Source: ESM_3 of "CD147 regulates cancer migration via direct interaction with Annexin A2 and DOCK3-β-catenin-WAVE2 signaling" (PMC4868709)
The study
The authors work with human liver and lung cancer cell lines and ask how the membrane glycoprotein CD147, the protein Annexin A2 and the guanine nucleotide exchange factor DOCK3 relate to the cytoskeleton and cell movement. They use siRNA knockdown, among other methods.

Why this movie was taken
It is one of a pair of live-cell movies (ESM_2 and ESM_3) comparing A549 human lung cancer cells transfected with siRNA against DOCK3 (siDOCK3) or with control siRNA (siCtrl). The file does not say which treatment is shown; by file order it may be siDOCK3, but this is unsure. Cells were harvested 24 h after transfection and allowed to attach for 12 h on fibronectin-coated dishes. Single panel, greyscale transmitted light (DIC according to the figure legend), no fluorescent marker identified. The methods give images every 2 min; 21 frames. No clock or scale bar in the frames.

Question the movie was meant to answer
How do the cell edges and lamellipodia behave over time under this siRNA treatment, compared with the other movie of the pair?

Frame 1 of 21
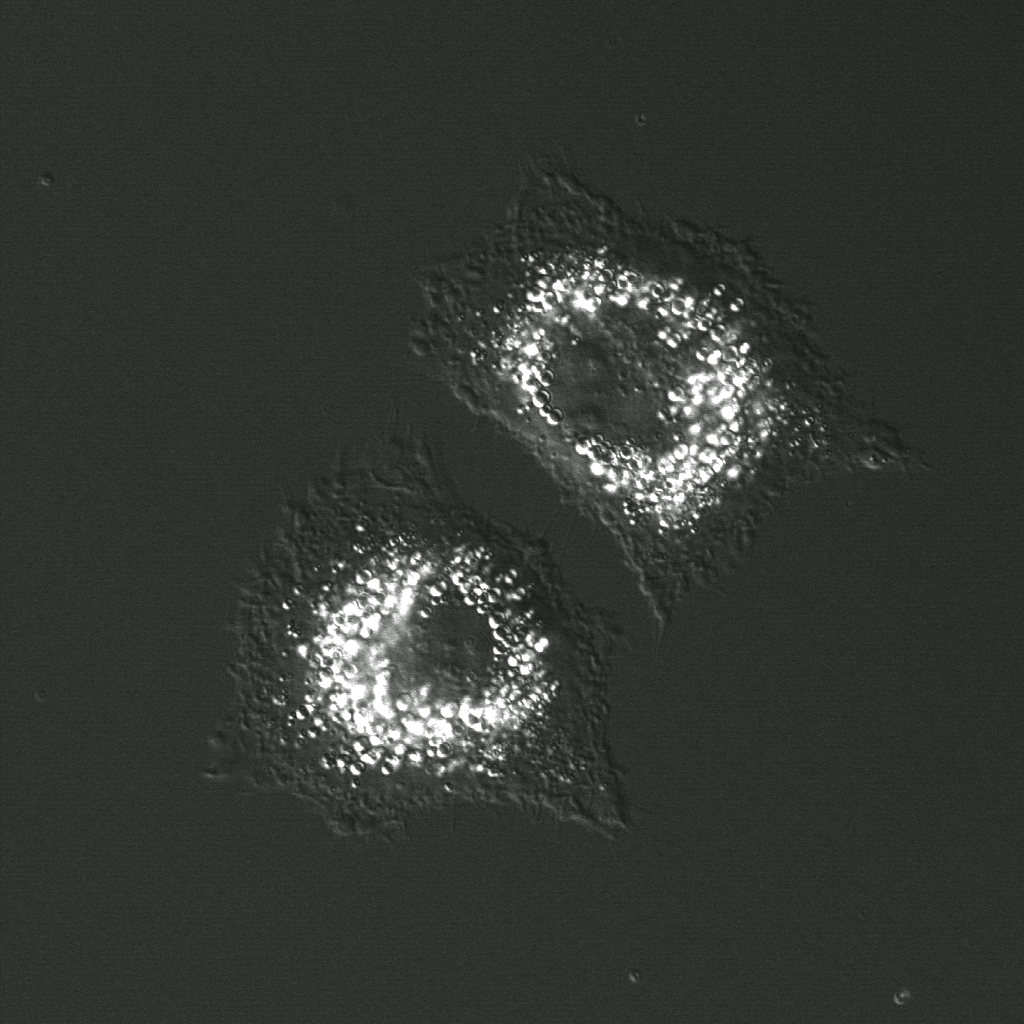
Two A549 lung carcinoma cells sit on fibronectin, which their integrins grip so that actin polymerising at the rim can push the membrane outward. In migrating cells generally, Rac1 switches on WAVE and Arp2/3 to build the branched actin of a lamellipodium, while RhoA and myosin II pull on adhesions and retract the other edges. DOCK3 is known from other work as an activator of Rac, so the experiment asks whether edges protrude, ruffle and polarise differently when it is depleted; which siRNA these cells received is not stated.

After about 12 h of attachment, both cells are well spread and separate, divided by a narrow cell-free gap. Each has a smooth nuclear region ringed by densely packed, refractile granules, perhaps lipid droplets or lamellar-body-like organelles, which A549 cells can make, though unlabelled DIC cannot identify them. The thin outer cytoplasm is largely free of the larger granules. Its corners are drawn to points with straight or concave edges between them, suggesting contractile tension between anchored adhesions. Fine spikes project from several margins and could be filopodia or retraction fibres. Neither cell shows one dominant, broad lamellipodium, so front and rear are not yet clear; only later frames can show which edges are active.

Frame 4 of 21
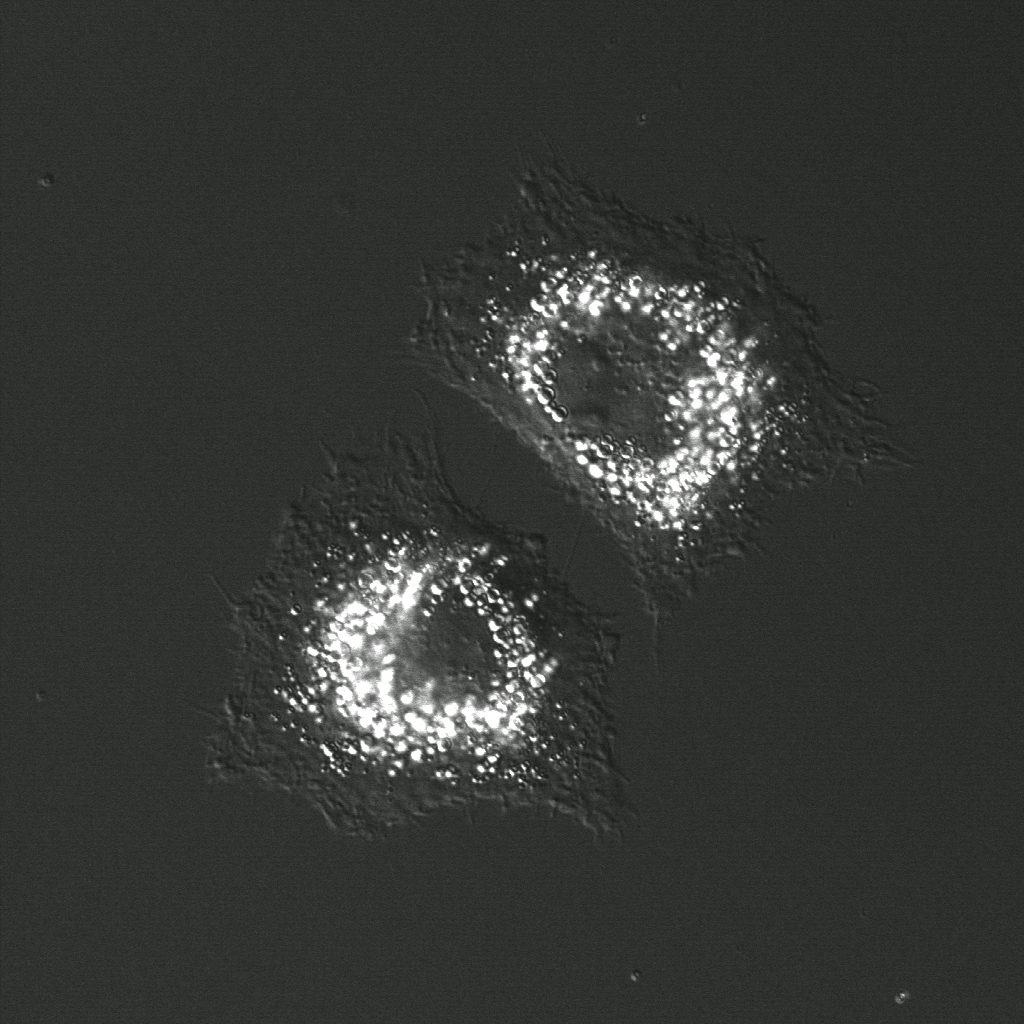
Over these six minutes both cells remodel their rims without moving off, so protrusion and retraction roughly balance around each cell, with protrusion slightly ahead. The nuclei and granule rings keep their places, and the concave edges still span much the same corners, which suggests adhesions there are holding against contractile pull. Individual granules shuffle, probably through motor-driven transport on microtubules.

The clearest activity is thin spikes rather than a broad advancing sheet. At the upper cell's lower corner, the tip fans into a wider lobe by two minutes and then draws back, leaving a fine process that keeps the line of the strand already there at the start and reaches only slightly farther. A fixed line exposed by a receding edge suits a retraction fibre held by adhesions, though the small gain in length and stronger contrast would also fit a filopodium growing on bundled actin. Other spikes become more obvious on the upper cell's left and right corners and the lower cell's upper and left margins, including a long curved one facing the gap. A straight, faint strand has spanned much of the gap since the first frame, though contact between the cells is unproven. Neither cell has polarised; without the paired movie, this cannot be credited to DOCK3 loss.

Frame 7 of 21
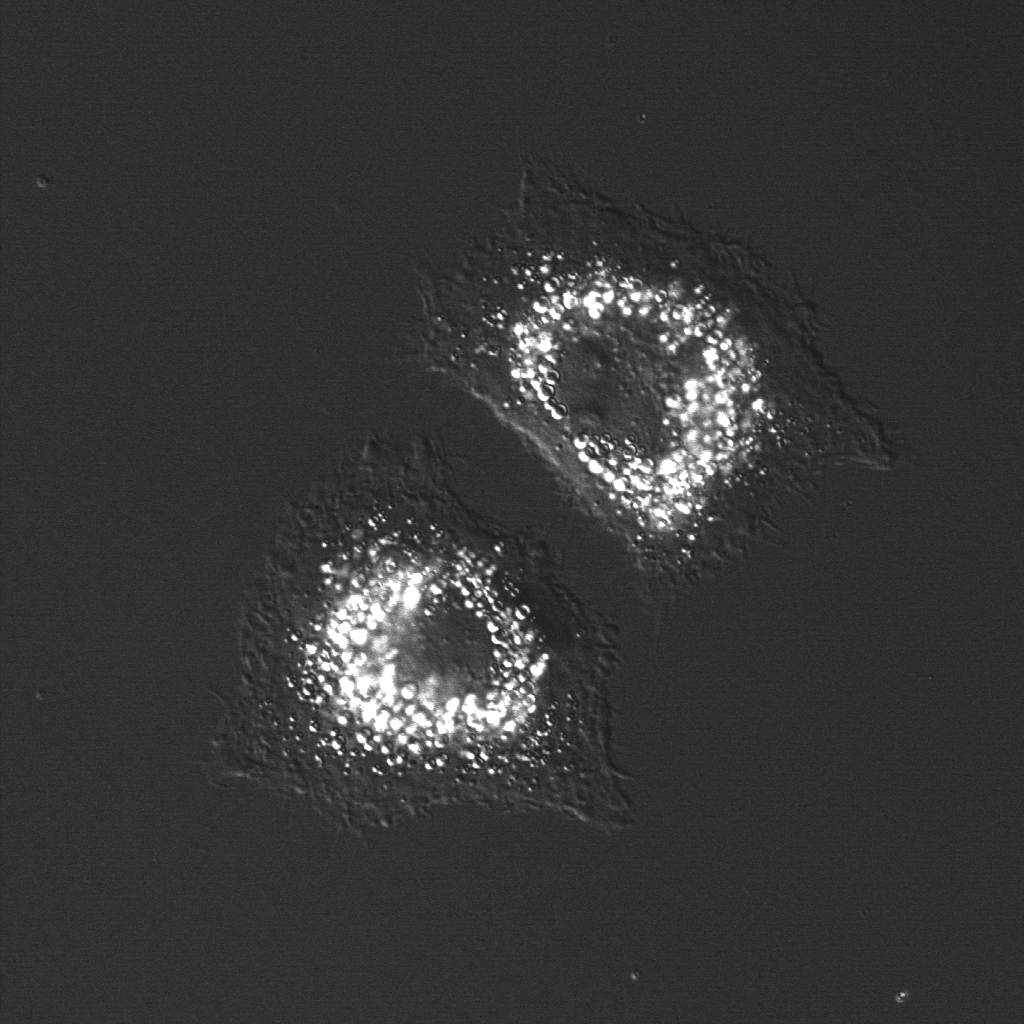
Both cells now withdraw many of the fine processes they had put out, and their corners become simpler, so retraction outweighs protrusion, by nearly two to one around each cell. The lower cell's long curved process facing the gap is gone two minutes later, a lifetime that suits a filopodium that failed to build lasting adhesions. The thin process below the upper cell's lower corner behaves differently: it fades but stays faintly visible on the same line throughout, while the corner behind it changes shape and ends blunter and slightly drawn back. A strand that outlasts the edge behind it is probably still anchored to the fibronectin, and a small focus shift may hide it and other spikes.

The upper cell's right corner goes from a spray of spikes to one tapered point beside a straighter edge, probably as actomyosin pulls membrane taut between remaining adhesions. Its gap-facing margin also stands out as a thicker ridge, perhaps a contractile actin bundle or folded membrane. The lower cell's bottom corners still hold, and both nuclei stay put: the cells are probing and tightening without choosing a front. No broad lamellipodium has developed.

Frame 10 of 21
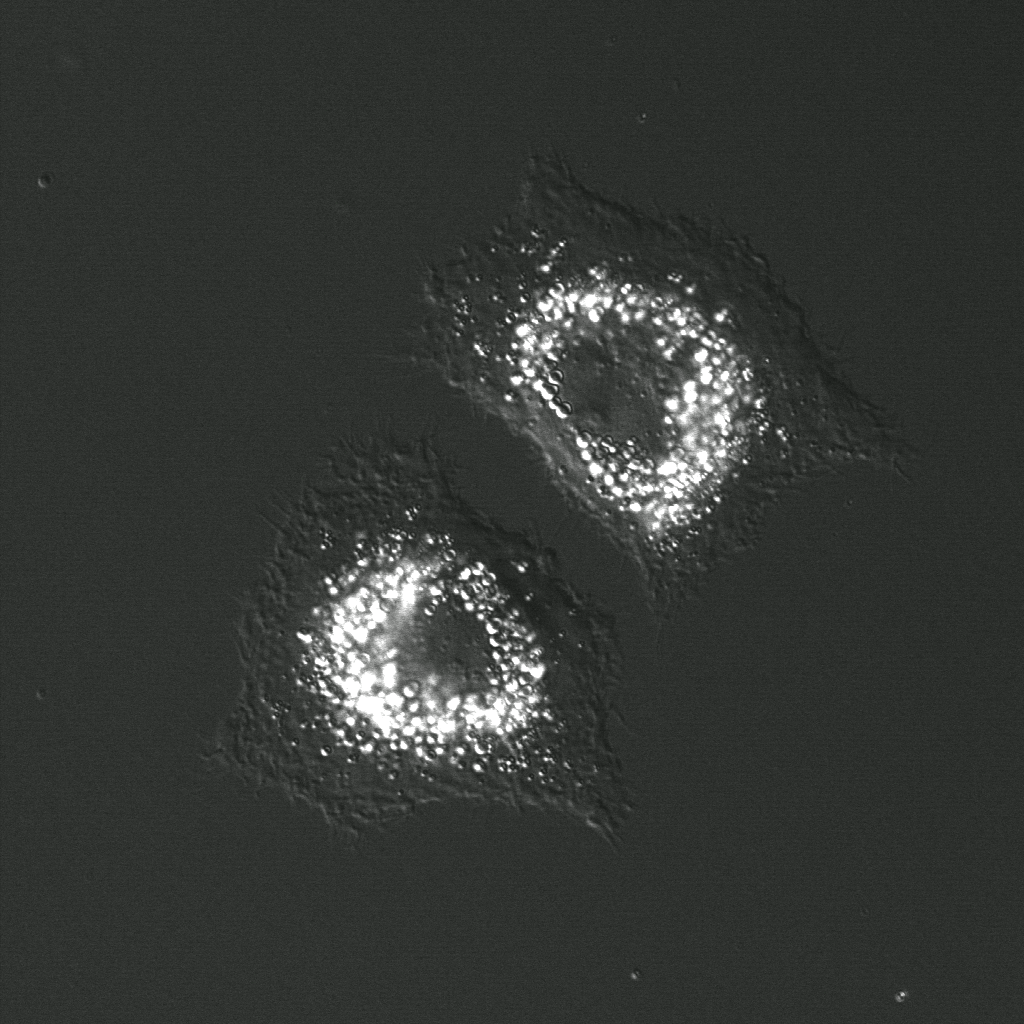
Both cells swing back from withdrawal to renewed probing, and much of it reuses the same corners. The upper cell's lower corner, blunted six minutes ago, puts out fine processes by two minutes, fills in as a small lobe at four, then narrows to a point. This sequence suggests bundled-actin spikes followed by a brief patch of branched-actin membrane that adhesions only partly held. The faint strand below that corner stays on its old line and stands out again at two minutes, so an anchored strand has outlasted a full retraction and regrowth of the edge. The right corner also tapers further and regains spikes.

The lower cell's upper margin changes most, but it oscillates rather than advancing steadily. Its shoulder pushes out as spiky lobes by two minutes, recedes at four and is out again at six, where the notch beside it has filled and the fringe stands about where it stood at six minutes into the movie. This is a brief, lamellipodium-like recovery of lost ground. The lower-left corner meanwhile thins, probably under contractile pull. At four minutes a fine process also reaches from this cell's gap-facing corner toward the upper cell, without proven contact. Granules have thinned beneath the upper margin, so they are not following it outward. Both nuclei hold position, so local protrusion has not become migration.

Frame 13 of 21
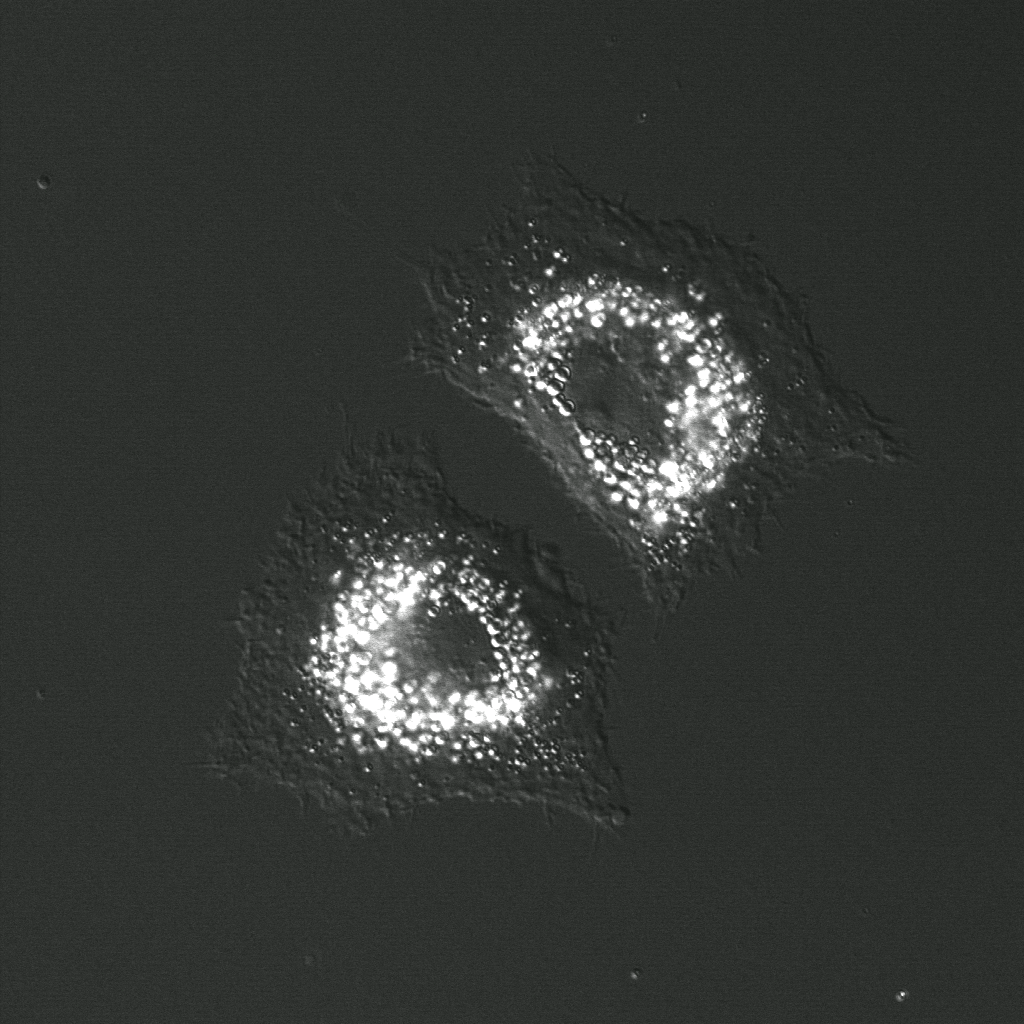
Both cells keep cycling protrusion and retraction at corners they already hold, and neither has turned this into a lasting front. The upper cell's lower corner, a narrow point six minutes ago, ends as a wider, spiky lobe with one thin process beyond it, on the line of the earlier strand. This fits renewed actin assembly on surviving adhesions, while the right corner gains no net ground. At two minutes fine spikes from the two facing corners reach toward each other across the narrowest part of the gap, but no contact is resolved and they shorten again, so the gap stays open.

The clearest change is on the lower cell's gap-facing margin: a small bump becomes a ridge by four minutes and a looped fold by six. This is probably a membrane ruffle, an edge lifting or folding back because new adhesions do not hold it down, though contraction could also buckle it. The shoulder of its upper margin gives back most of last interval's gain within two minutes and has not recovered it by six, although a long, filopodium-like spike grows there. That brief advance therefore was not stabilised.

The upper cell's outlying granules thin out while a small cluster appears in the lower cell's flank away from the nucleus, suggesting transport, though focus may contribute. The nuclei stay put.

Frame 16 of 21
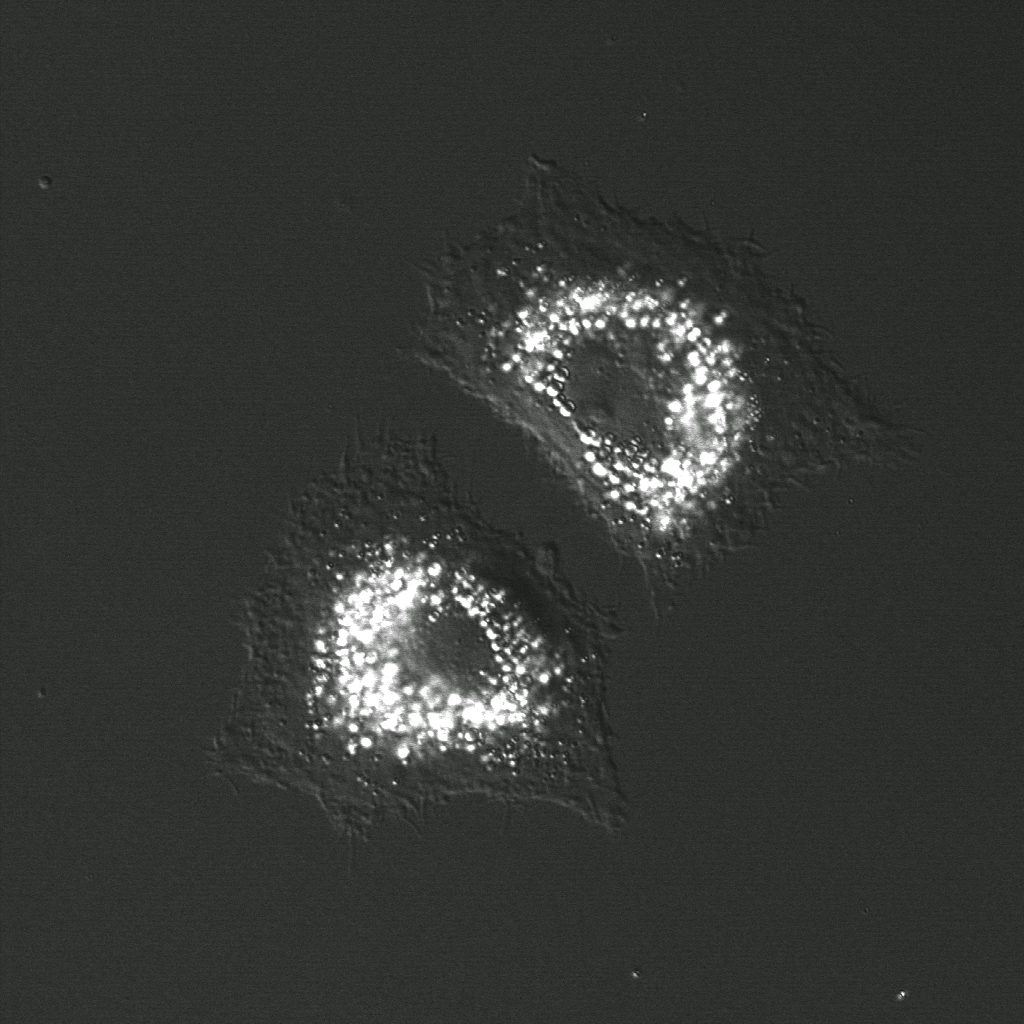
Both cells keep their anchored outlines while giving back some recent protrusions, still without choosing a front. The upper cell's lower corner changes most: its spiky lobe draws back within two minutes, then a long tapered process appears and ends as thin, forked strands beyond a blunter margin. These may be retraction fibres held by fibronectin adhesions as the membrane recoils, although renewed filopodial growth would look similar. The same cell's top corner tightens to a folded tip, while its right corner gains little.

The lower cell's fold on the gap-facing margin persists and compacts into a knob. Because it stays at the edge rather than travelling inward, a simple ruffle now seems less likely than a trapped fold or small bulge. The nearby corner puts out spikes, as does the bottom margin. The long spike on the upper margin is gone within two minutes, but another stands on the same shoulder by the end, so spike turnover there continues.

Fewer outlying granules remain visible in both cells. Inward transport could do this, but the granules around the nuclei blur over the same minutes, so a focus shift may account for much of it. The nuclei hold position, so edge turnover still produces no migration.

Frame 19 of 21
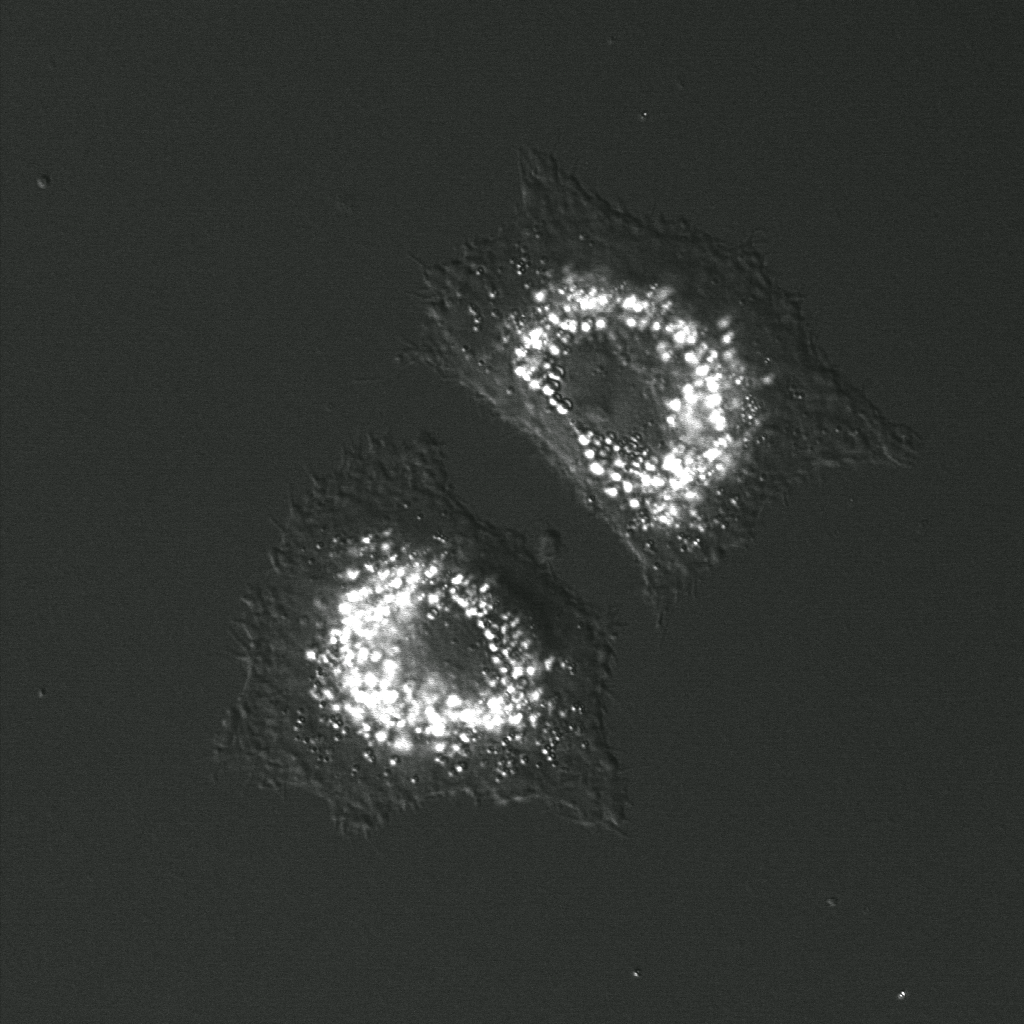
Both cells continue to rebuild the corners they already hold. At the upper cell's lower corner, membrane fills in along the forked strands within two minutes, so the margin ends as a spiky wedge with only a short process beyond it. The strands were therefore not just remnants of retreat: whether filopodia or retraction fibres, their adhesions probably guided new actin-driven protrusion. In spreading fibroblasts, lamellipodia that advance over filopodia elongate the adhesions along their shafts (PMC4167701). The gap-facing edge runs straight into this wedge, consistent with actomyosin tension along it. The same cell's top corner also unfolds into a longer point.

The lower cell loses spikes from its upper and bottom margins, and its gap-facing corner shrinks slightly. The knob beside that corner rounds up and stands farther out, making a membrane bulge likelier than a trapped fold; its persistence argues against a typical bleb, which usually retracts within a few minutes.

Outlying granules stay about as sparse as six minutes ago in both cells, neither recovering nor thinning further, so sustained inward transport is not evident here. Both nuclei stay put, and neither cell has formed a lasting front.

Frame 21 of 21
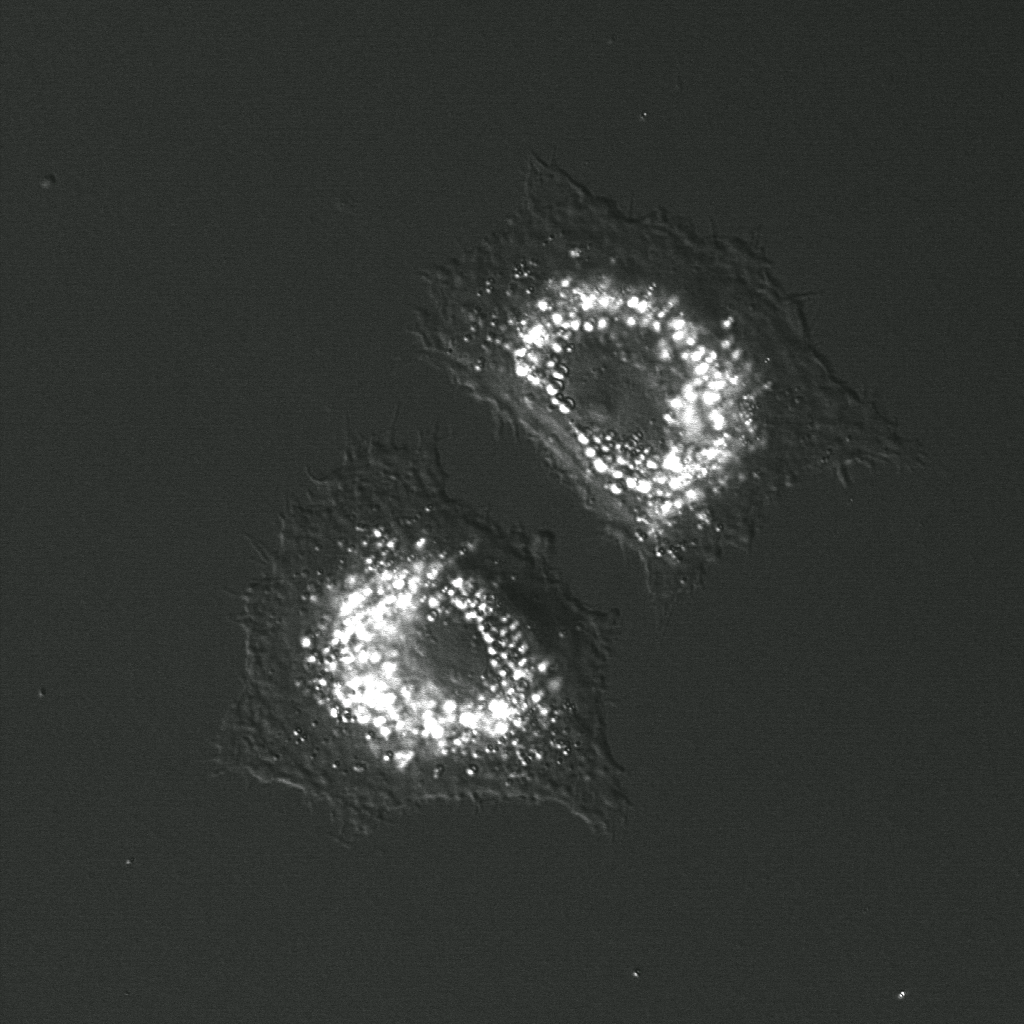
Both cells end the movie as they began, probing from anchored corners without committing to a front. Over these four minutes thin spikes multiply on the lower cell's upper and left margins and at the upper cell's right corner, suggesting renewed filopodial growth; slightly sharper focus near the substrate may exaggerate this. The upper cell's lower wedge draws back, leaving fine processes, and its left corner also retracts. Its gap-facing edge loses its straight line and becomes scalloped and spiky, so the tension inferred there has probably eased or been redistributed.

The lower cell's knob gains fine spikes beside it and still stands out from the margin at nearly its earlier size, so it has not been resorbed. Something, perhaps a rebuilt actin cortex or an unadhered fold, must be keeping it up. The bottom edge forms a smoother arc between held corners, consistent with contractile tension.

Across about 40 minutes, protrusion and retraction nearly balance, with retraction slightly ahead: the spread area falls by about 4%, part of which may be fading focus, and the nuclei barely move. This could fit weak Rac-driven polarisation after DOCK3 depletion, but two unidentified cells cannot show that.

